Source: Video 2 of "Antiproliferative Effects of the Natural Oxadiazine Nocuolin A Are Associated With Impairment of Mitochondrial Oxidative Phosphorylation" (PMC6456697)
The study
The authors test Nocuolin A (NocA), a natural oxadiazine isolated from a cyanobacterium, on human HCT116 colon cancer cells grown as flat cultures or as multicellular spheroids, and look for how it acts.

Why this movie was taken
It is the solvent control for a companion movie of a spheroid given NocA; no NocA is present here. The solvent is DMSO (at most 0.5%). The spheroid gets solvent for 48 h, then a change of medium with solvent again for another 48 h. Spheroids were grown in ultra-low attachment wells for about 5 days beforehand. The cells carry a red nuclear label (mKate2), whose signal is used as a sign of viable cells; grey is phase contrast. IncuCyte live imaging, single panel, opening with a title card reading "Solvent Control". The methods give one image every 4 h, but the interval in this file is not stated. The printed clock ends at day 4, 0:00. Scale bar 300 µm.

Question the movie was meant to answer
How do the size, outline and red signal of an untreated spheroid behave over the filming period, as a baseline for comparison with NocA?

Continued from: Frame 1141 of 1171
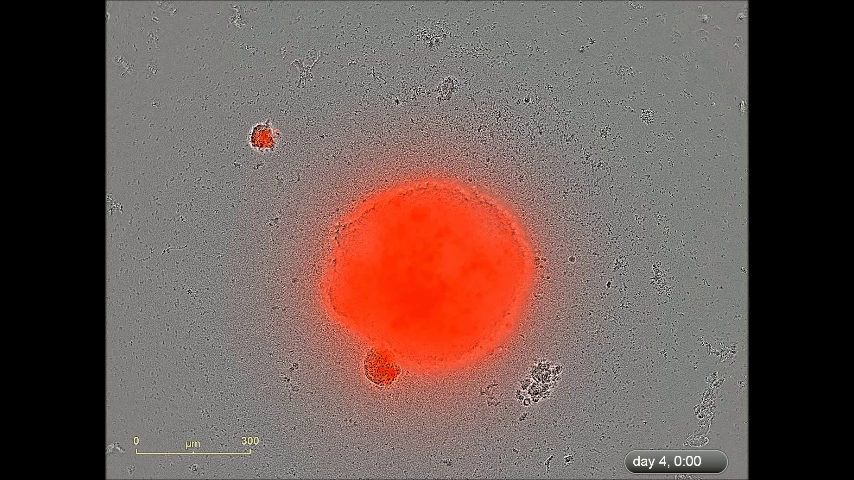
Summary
The HCT116 spheroid is a cohesive mass of living cells that behaves like a slow viscous droplet: cell-cell adhesion and cortical tension probably round it, while tissue viscosity sets the pace. It had captured a flanking aggregate broadly by 3 h, filled in most of the neck by 6 to 9 h, and kept smoothing the join through day 1. After the 48 h mark, the surrounding bodies were abruptly rearranged, probably by the medium exchange, but the spheroid stayed whole. It captured another aggregate between about 7 and 9 h on day 2, reduced it to a shoulder by 15 h, then remodelled slowly until day 4. A last aggregate touched it by about 9 h on day 3 without merging. Loose bodies, including unlabelled ones, drifted inward, so fluid movement and a curved well floor probably delivered them. mKate2 stayed strong. No division was seen directly, but slow enlargement between captures suggests it; in other colon cancer spheroids above 300 µm it lies mainly in the outer layer (PMC5352092).

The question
The movie answers partly. With solvent alone, the spheroid stays intact, cohesive and strongly labelled for four days, apart from small mKate2-poor patches. Its outline changes quickly through capture and slowly through rounding and enlargement. At the dark rim, its axes rise from about 490 by 390 µm at 12 h on day 0 to about 530 by 465 µm at 21 h on day 3. Its profile gains about 10% from 12 to 48 h without clear capture, and about 10% from 12 h on day 2 to 21 h on day 3 after its last one. Captured aggregates supply only a few per cent of the volume each, so net growth is likely, with flattening, rolling and late focus blur as alternatives. In the companion NocA movie the labelled profile also widens during the first 48 h, so area alone is a poor early readout. There the margin turns ragged and the most strongly labelled area falls by roughly 40% from its peak, whereas here it increases. Near-saturated widefield signal cannot measure viability or exclude a dying core, and one spheroid shows no variability.

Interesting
First, the aggregates differ in fusion. One became a broad bud within about 3 h, whereas another stayed distinct about 15 h after apparent contact. The difference is clear; the cause is uncertain. HCT116 cells that fail to join spheroids can lack P-cadherin (PMC5773514), so cadherin levels are one candidate and cell health another. Imaging P- and E-cadherin and a death dye during controlled pairwise fusion would test it.

Second, small aggregates diverge. One widened from about 58 µm at 9 h to 76 µm at 48 h, and what is probably the same one reached 87 to 89 µm on day 3, about a 3.5-fold rise in volume if round. Another lost detectable mKate2 between 12 and 15 h on day 2, and a third became ragged. Small size should favour oxygen supply, so weak adhesion, lost survival signalling or earlier damage may decide which fail. I am fairly confident of the enlargement and moderately confident of the deterioration. EdU and caspase reporters in size-sorted aggregates, with and without DMSO, would test this.

Third, the mKate2 haze around the spheroid broadens by day 4. This might mean more total label from growth, hidden by saturation, but scattering or focus could explain it, and haze also broadens around the NocA spheroid. My confidence is low. Unsaturated light-sheet imaging with EdU and a death dye would separate division, core loss and optics.

